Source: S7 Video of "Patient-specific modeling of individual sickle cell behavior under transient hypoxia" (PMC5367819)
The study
The authors combine microfluidic experiments on red blood cells (RBCs) from patients with sickle cell disease with particle-based computer simulations, to study how individual cells move through capillary-like channels when oxygen is lowered and restored.

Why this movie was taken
It follows a single stiff sickle RBC in a channel where other cells already block some of the way. The frames look like real microscope images, not a simulation. It is a single view with no fluorescent marker described; the purple tint is not explained. The PDMS channel has rows of periodic obstacles; the gaps between them are microgates 15 µm long, 4 µm wide and 5 µm high. The experiments were run at 37°C, with oxygen going from 20% to below 5% within 15 s and then held at 2%. The patient, hydroxyurea treatment, cell density fraction, flow direction, oxygen level at each frame and frame interval are not stated for this movie. No clock or scale bar is visible in the frames supplied.

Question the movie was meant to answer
How does a stiff sickle RBC move through the channel when there are blockages in it?

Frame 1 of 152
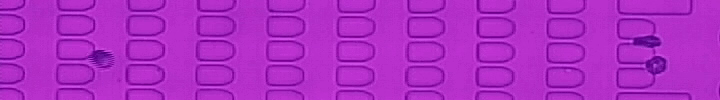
The system is sickle red blood cells being pushed through artificial capillaries. A healthy red cell, a flexible bag of hemoglobin about 8 µm across, folds to pass a 4 µm slit. In sickle cells, deoxygenated hemoglobin S is known to polymerize into fibers that stiffen and distort the cell, so a tight gap can trap it. Each row of posts offers several parallel gates, and a plugged gate diverts plasma and later cells into its neighbours. The experiment asks whether a stiff cell can still find a way through when some gates are taken.

At this moment two cells occupy adjacent gates in the end row. One is narrowed and lies partly inside its slit with an end protruding; the other, rounder and wider than the gate, sits at the mouth with an uneven interior, consistent with internal polymer, though the contrast cannot prove it. They are probably the blockages, but one frame cannot show that they are fixed. A third cell lies in the open space between rows at the far end of the array, and its comb-like blur suggests it is moving fast during capture. Most other gates are open, so flow can probably continue. The oxygen level and flow direction cannot be read here, although the rounded post ends beneath the lodged cells may face upstream.

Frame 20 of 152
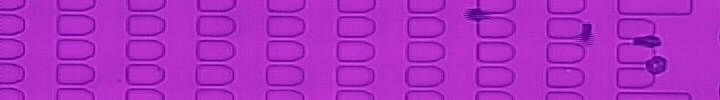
Flow carries cells from the rounded post faces toward the flat ends, and traffic bypasses the blocked gates. The cell seen earlier between rows moved away from the lodged pair and left the field, so the pair sit in the entrance row, not the last one. Both have kept their place and shape while others passed, which supports true blockages: driving pressure is not pushing them through, probably because they are too stiff to fold, though adhesion could contribute.

Two new cells arrive upstream. The first, broad and dimpled, pauses against the corner of the side wall, then slips through the open gate beside that wall and has now reached the third row. The second arrives already about twice as long as it is wide, lying across the flow before any gate has squeezed it. It turns lengthwise to follow through the same gate, but now lies crosswise against a post face in the second row, its lower end toward the neighbouring gate. It may be pivoting to enter there, which would suit a stiff cell, but its stiffness is not yet shown.

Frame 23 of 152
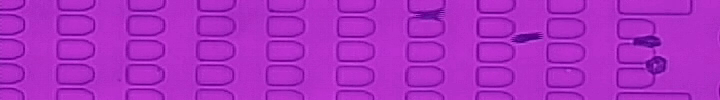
The second cell gets through by turning rather than visibly being squeezed. Lying crosswise on the post, it swings its long axis into line with the flow and passes through the neighbouring gate without a visible pause, confirming the pivot suggested earlier. Flow dividing around the post probably pulled harder on the end nearer that gate, levering the cell in. Beyond the gate it stays slender, pointing toward the next slit.

The first cell behaves differently: leaving the third row, it broadens in the open space, then narrows again on entering the fourth-row gate in line with the bypass. That suggests a membrane and interior soft enough to deform and recover, although rotation of a flattened cell could contribute. The second cell's persistent slimness makes it the better candidate for the stiff cell. Slow recovery from the slits is a weak alternative, since it was elongated before the first gate, but a tilted or folded disc remains possible, and motion blur stretches its apparent length.

The two lodged cells have not moved, so the entrance-row blockages persist while downstream gates still carry traffic.

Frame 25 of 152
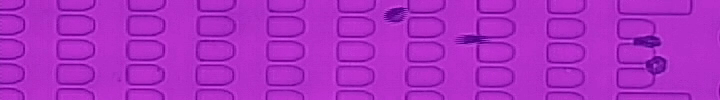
Both travelling cells clear another row without stopping, while the lodged pair stay fixed in the entrance row. The second cell enters the third row already turned lengthwise, slides through the gate in line with the one it used before, and is now emerging as slim as it went in. Because it met this slit end-on, it needed no pivot, which fits a stiff cell that passes by alignment. Whether it stays narrow once fully out is the better test.

The first cell leaves the fourth-row gate and broadens almost at once into a tilted oval, repeating its earlier widening. A soft cell springing back explains this well, though a rotating disc still could. The second cell gains on it, probably because fluid speeds up in the slits and slows in the spaces between rows, as well as any difference between the cells.

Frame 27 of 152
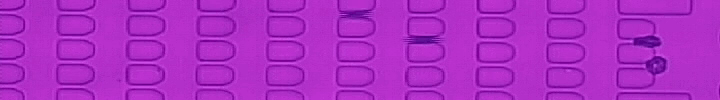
The second cell passes the test set earlier: it crosses the open space between the third and fourth rows and stays slender, widening only slightly before its leading end meets the next slit. It then slides lengthwise into the fourth-row gate in the same lane and is already starting to emerge, without pausing or pivoting. The first cell, by contrast, is a broad oval as soon as it is free of its slit, then narrows to fit the fifth-row gate. This difference favours a stiff, elongated second cell and a softer first one, though the second cell's time in the open is brief. A full-width disc standing on edge is less likely if the channel is only 5 µm high throughout, but a folded or tilted cell remains possible.

Both cells move farther per frame as they enter the slits, supporting the idea that fluid speeds up there. The lodged pair remain fixed, so alignment with the flow, more than softness, probably lets the second cell pass.

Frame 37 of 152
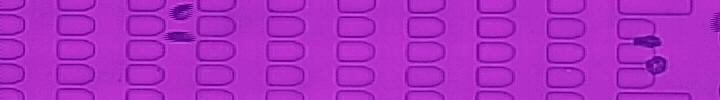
The second cell now overtakes the first cell's one-row lead, showing that a slender, probably stiff cell can travel quickly once aligned with the flow. It passes the fifth, sixth and seventh rows in one lane without lodging. It tilts one way entering the fifth gate and the other way leaving it, but is lengthwise again by the sixth, perhaps because flow converging on each slit realigns it.

The first cell widens between rows and narrows in every gate. Repeated reshaping probably slows it, whereas the second needs little deformation; unequal flow between lanes could also explain the difference.

They enter the seventh row almost together and emerge side by side, giving the fairest comparison so far: the first promptly becomes a broad oval while the second stays slim. This strengthens the stiff-cell identification, although a folded cell recovering slowly remains possible.

Upstream, another cell is just arriving, and the lodged pair still hold their entrance gates.

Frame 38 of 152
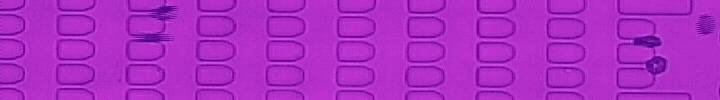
The slender second cell pulls ahead at the eighth row because it has little reshaping to do, while the broader first cell must deform to enter. They began almost level, yet the second cell is now mostly inside its gate, without pausing and only slightly narrower than it was in the open space. The first cell has advanced less: its front is in the neighbouring gate while its wider rear still spans the rounded post corner. Such a taper suggests that the membrane and interior are yielding as pressure drives the cell in, and this reshaping probably uses time that the aligned cell saves. One interval cannot exclude faster flow in the second cell's lane, and comb-like motion blur makes cell lengths unreliable.

Upstream, the newly arriving cell is now fully in view, broad and roughly round, approaching the entrance row. The lodged pair are unchanged, so it too will need an open gate to get past, but its route and stiffness are not yet shown.

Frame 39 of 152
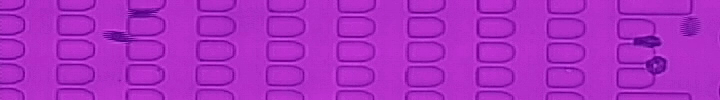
The gap between the travelling cells widens because the slender second cell is leaving its eighth-row slit while the first is only now fully threaded into its own. The second cell advances nearly a gate length, about one and a half times as far as the first. It emerges tilted and only slightly wider than it was inside, so it shows little of the first cell's broad rebound, although part of it is still near the slit and recovery could be incomplete.

The first cell's wide rear, which straddled the post corner, has now drawn in and its body fills the slit. This supports the view that it yields under pressure, and that entry is its slow step. Faster flow in the second cell's lane remains possible.

Upstream, the arriving cell stays broad and moves less than either, as expected where fluid is not confined to slits. It is nearing the open gate beside the side wall, while the lodged pair remain fixed.

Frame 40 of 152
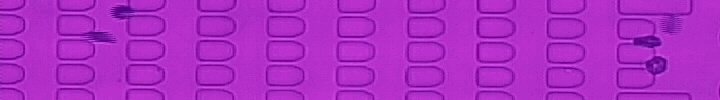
The first cell springs free of the eighth-row gate and stops losing ground. It covers about the same distance as the second this time and bulges into a broad body at the slit's exit. Entry therefore seems to be its slow step; once threaded, it moves with the fast fluid in the slit, while the second cell is in the wider space between rows, where fluid slows. The widening gap was thus partly a matter of where each cell sat.

The second cell loses its tilt and points its leading end into the ninth-row gate, again without a pivot, probably turned by converging flow. It remains narrower than the first cell, but between rows it is still wider than the slit, so it must deform or turn somewhat to enter: stiffer at most, not rigid.

Upstream, the arriving cell speeds up toward the open gate beside the wall, still broad, as the lodged pair hold.

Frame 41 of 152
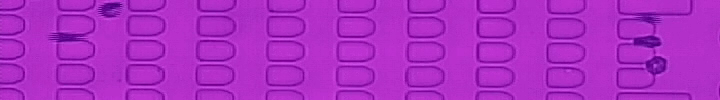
The slender second cell shoots through the ninth-row gate, moving most of a gate length while the first cell, now in the open space between rows, covers less than half that. The roles of the last interval are reversed, so the gap from moment to moment depends on which cell is in a slit, where fluid runs fastest. That alternation does not explain the whole lead: over complete rows the second cell has needed about 2.7 frames per row and the first about 4, so it is truly quicker. Less reshaping at each entry would explain this, though its lane could also carry faster flow. The second cell was wider than the slit at its mouth but now fills it, its front just emerging, so it narrowed or turned without stopping. The first cell stays broad, with a paler centre that could be a dimple or fold seen at a tilt.

Upstream, the arriving cell has mostly entered the open gate beside the side wall, going from broad to slit-width within one interval. It is probably deformable, though partial turning could contribute. It follows the same detour as the earlier two, past the unmoved lodged pair, so this gate still works as the bypass.

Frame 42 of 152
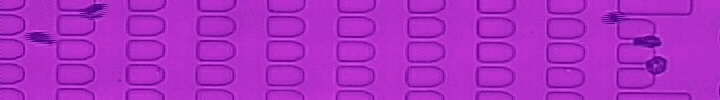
The first cell meets the ninth row as it met the eighth: its leading end has entered the gate while its broader rear still lies slantwise over a rounded post corner. It advances only about three fifths as far as the second cell, so the repeat supports entry being its slow step, probably because its body must deform or swing into line before the flow can draw it in.

The second cell has cleared its ninth-row slit and widens only modestly, tilting a little with its rear trailing toward one post. This limited rebound again fits a stiffer cell, although motion blur hides its true outline and it has only just come free.

The newest cell passes almost the whole entrance gate beside the side wall in this one interval and is already emerging, so the bypass carries fast flow. Its width beyond the slit will show whether it springs back. The lodged pair remain fixed despite this traffic.

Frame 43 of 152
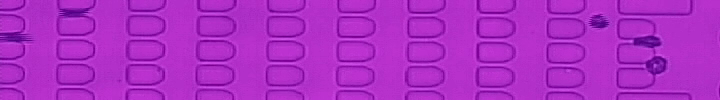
The newest cell shows what its exit was expected to test. Once clear of the entrance gate it regains a broad, roughly round outline within one interval, as the first cell does. This supports a membrane and interior soft enough to recover, though a disc turning back from edge-on is not excluded. It also drifts sideways, away from the side wall and toward a post in the second row. Fluid leaving the bypass probably fans out behind the lodged pair, whose plugged gates supply little flow, and this may also be what brought the second cell against a post there.

The second cell loses its tilt and slides into the tenth-row gate without pausing, its rear still at the mouth. It narrows only slightly, so alignment seems to do most of the work. The first cell's slanted rear has swung in and the cell now fills its ninth-row slit, having yielded as it did at the eighth. The lodged pair remain fixed.

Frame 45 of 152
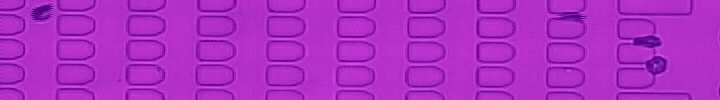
The newest cell slips off the second-row post rather than lodging on it. Its leading end reaches the gate in line with the bypass while its rear lies slantwise across the rounded post corner. One interval later the whole cell is drawn out narrow inside the slit. This is the same entry the first cell made in the eighth and ninth rows, so it supports a deformable cell that swings in and yields as pressure pushes it, though turning edge-on could contribute. The sideways drift did not carry it into the next lane, where the second cell went; a small difference in where a cell meets the dividing flow probably sets its route.

The first cell leaves the ninth-row slit and broadens into a tilted oval, rebounding as before. The second cell has left the field through the tenth row without a visible stop, so its final recovery cannot be judged. The lodged pair stay fixed.

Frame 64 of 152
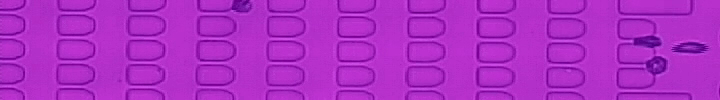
The newest cell keeps yielding gate after gate, threading rows three to six in a single lane without lodging. It is narrow inside slits and broad at post faces, which supports a deformable cell, though reorientation can still contribute. Before the sixth and seventh rows it drifts onto the post bordering the lane at the field edge. At the sixth it still swings into the gate. It now rests on the seventh-row post's rounded end, having covered less than half a row since leaving the sixth slit, and its reduced blur also suggests slowing. Slower fluid between rows and the wait to turn in probably both contribute. The first cell has left the field downstream.

Upstream, a new cell arrives lengthwise, long and slim with a paler centre, although blur exaggerates its length. It heads toward the post between the unmoved lodged cells. If it stays slender it may be a better stiff-cell candidate than the second cell; its shape alone cannot show that.

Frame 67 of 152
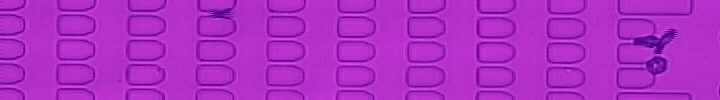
The new slim cell is stopped by the blockage and turned by it. Its leading end runs in beside the protruding tip of the narrower lodged cell, toward the post between the lodged pair, and its advance ends there. Its rear keeps coming and swings toward the side wall with the bypass gate, slowly at first and then sharply in the last interval, while its front slides the opposite way, toward the rounder lodged cell. The cell is left slanted across the flow, turning about its contact with the lodged cell's tip like a lever on a fulcrum. Fluid diverted around the plugged gates toward the bypass probably pushes the longer rear part.

The cell stays long and slim through the collision, about 14 µm by the 15 µm gate scale, rather than crumpling, which strengthens it as the stiff-cell candidate. A slight bend near the contact could be real flexing or just overlap with the lodged cell, and adhesion could help hold it. The lodged pair do not shift.

Downstream, the newest cell slips off the seventh-row post and threads its gate, narrow again, so that slowdown was only a delayed entry.

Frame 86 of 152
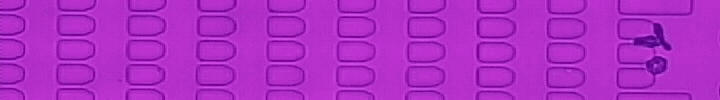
The slim cell is now held across the entrance like a bar, adding to the blockage. Within two frames of the last note it completes its see-saw over the protruding tip of the narrower lodged cell: its rear swings downstream onto the post beside the bypass gate, while its former front lifts off and points upstream. The tip, near mid-body, serves as the fulcrum.

It then stays still for the rest of the interval. Flow toward the bypass probably presses it against two supports, the post and the lodged cell, with too little turning force to tip its end into the gate. It stays long and slim, supporting stiffness, though it bends at the contact, so it is not perfectly rigid; adhesion may help hold it.

The lodged pair do not move. Downstream, the newest cell threads the last rows and leaves, so flow continues during most of this stall. The bypass gate still looks open.

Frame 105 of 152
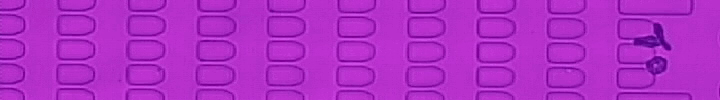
The slim cell does not visibly move or change shape: it stays propped between the post beside the bypass gate and the protruding tip of the narrower lodged cell. The forces on it therefore look balanced, with flow pressing it onto its supports but not tipping it into the gate; adhesion could also help hold it.

Its bend neither deepens nor relaxes, so the cell shows no slow yielding over a hold about as long as earlier cells took to cross several rows. A soft cell would probably keep folding around its supports under steady flow, so this favours a stiff interior, such as polymerized hemoglobin S. The kink could even be part of its own shape rather than flexing.

The lodged pair are equally fixed. No travelling cell crosses the array in this interval, so nothing here shows how fast fluid is moving; weakened flow could also explain the stillness, although the bypass gate still looks open.

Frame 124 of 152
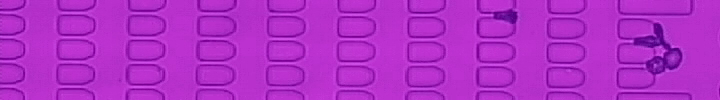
The blockage grows by delaying a new cell at its face, while the bypass gate still lets another through. That passage rules out stopped flow as the reason the slim cell is still: it keeps its place and bend while a cell sweeps past at a speed like that of the earlier bypass users. A third arrival, long and narrow, takes neither route. It reaches the upstream corner of the side wall, swings around it and leaves the field along the wall's end, probably into a neighbouring channel, so a long cell can also be turned away from this entrance altogether.

The captured cell is broad and roundish with a paler centre. It drifts slowly toward the plugged gates, probably carried by leakage around them, touches the slim cell's free tip, and rests between that tip and the rounder lodged cell for the last few frames. It is slightly indented at the tip, which suggests that it is softer than the bar touching it. Which neighbour stops it cannot be told yet; adhesion could also help.

The bypassing cell slows only after the entrance row. It takes about six frames to get through the second row, where an earlier broad cell took about three, then crawls at the third and stops with its leading end tapered into the gate and its wide rear outside. This could reflect a stiffer cell or weakening flow.

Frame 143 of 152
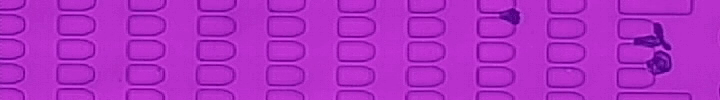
The blockage compacts: the captured cell slips past the slim cell's free tip and settles over the rounder lodged cell within the first few frames, then holds. The two outlines now overlap, so the newcomer probably drapes over or folds against its neighbour, which supports it being deformable. The slim cell's tip had only delayed it; the lodged cell is what stops it. The slim cell keeps its place and bend despite losing this contact, so its other supports, perhaps with adhesion, are enough.

In the third row, the tapered cell slowly backs out of its gate. Its leading end withdraws by about 2 µm, more than its rear moves upstream, so the cell also shortens and rounds up. Elastic recoil as driving pressure falls, or slight backflow, would explain this; sickling could add to the shape change but would not readily carry the cell upstream. No cell travels through the rows in this interval, so the flow here cannot be judged, although the captured cell is still being pressed downstream at the start. Both readings of the earlier crawl, weaker flow or a stiffer cell, therefore stay open.

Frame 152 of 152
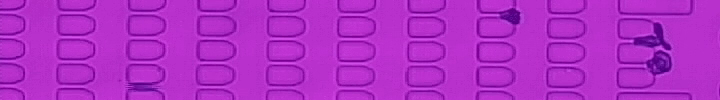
Flow is still driving cells through the array while the obstructions hold. A new cell enters from beyond the field edge, between the seventh and eighth rows, swings around a rounded post corner and fills the eighth-row slit within one interval. It speeds up as it enters and narrows to fit, so it probably deforms, though partial turning could contribute. Its advance at the slit matches that of broad cells early in the movie, so flow there is not weaker now.

The tapered cell in the third row neither advances nor backs out further, so it now plugs a gate of its own. Normal flow elsewhere weakens falling pressure as the reason for its stall. Local resistance or stiffening by hemoglobin S polymer now looks likelier, with adhesion possible; a brief pressure dip could still explain its recoil.

The slim cell keeps its bend and place across the entrance, and the captured cell stays against the rounder lodged cell. For the slim, probably stiff cell, passage therefore fails where existing blockages turn it crosswise, whereas the earlier slender cell passed by lining up with open gates.

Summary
Flow pushes red cells into slits narrower than a resting cell, so each must deform, line up or stop. Times are frame numbers, because the frame interval is unknown. Two cells plug neighbouring entrance gates throughout (1–152), while the gate beside the side wall serves as a bypass. By frame 20 two cells have used it. One broadens between rows and narrows in each slit, as a soft cell would. The other arrives elongated, pivots off a second-row post by 23, then threads later rows lengthwise, drawing level by 33 and leaving by 45. A third, deformable cell uses the bypass at 41–42. A slim cell strikes the blockage at 66, see-saws over a lodged cell's tip and lies across the entrance from 69 to the end. At 108–112 a long cell swings around the wall's upstream corner and leaves, while another takes the bypass. A broad cell rests at the blockage by 120 and settles over the rounder lodged cell by 127. The bypassing cell stalls in a third-row gate by 122, partly backs out by 143 and remains there. A different cell threads the eighth row at normal speed at 152.

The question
The movie answers partly. The slim cell is probably the one meant: the companion simulation (S8) shows a spindle-shaped stiff cell reaching a trapped cell and stopping beside it. Here the slim cell reaches plugged gates, is levered crosswise against a lodged cell and a post, and stays although a neighbouring gate still carries a cell past it (110–111). Another slender, probably stiff cell passes by turning into line with open gates (20–45), with little reshaping. So orientation and point of arrival seem to decide between passage and arrest, and existing blockages can turn a cell the wrong way. Stiffness is inferred from shape, oxygen, pressure and adhesion are unknown, and each outcome is seen once here.

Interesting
1. Blockages may recruit cells: the slim cell and then a rounder one join the lodged pair (66–127), a possible seed for larger occlusion. In the study's S3 movie a cell also lodges crosswise on a post and a later cell joins it. I am confident of the accumulation but unsure whether geometry or adhesion holds it. The best known adhesion receptor, Lu/BCAM, binds laminin α5 (PMC3155534), which this PDMS channel is not stated to contain. Reversing flow, restoring oxygen or comparing non-stick surface coatings would help separate the causes.

2. The third-row cell stalls, retreats about 2 µm and stays (122–152). It had slowed in the second row (112–118) after passing the bypass at normal speed, and flow elsewhere is normal at the end. Stiffening by hemoglobin S polymer or local resistance therefore looks likelier than lasting flow loss, though a brief pressure dip could cause the recoil. The retreat is clear, its cause is not, and the stall might be temporary, as one is in S3. Recording pressure with tracer beads and imaging polymer by polarized light, at known oxygen, would test it.

3. The slender cell needs about 2.7 frames per row and the first broad cell about 4 (20–43). The broad cell halves its width in each slit and loses time at entry, while the slender one narrows by about a fifth, so entry may limit the transit of deformable cells. My confidence is moderate, since lanes may differ in flow. Faster imaging of many cells, with bead-measured lane speeds and independent stiffness measurements, would test it.

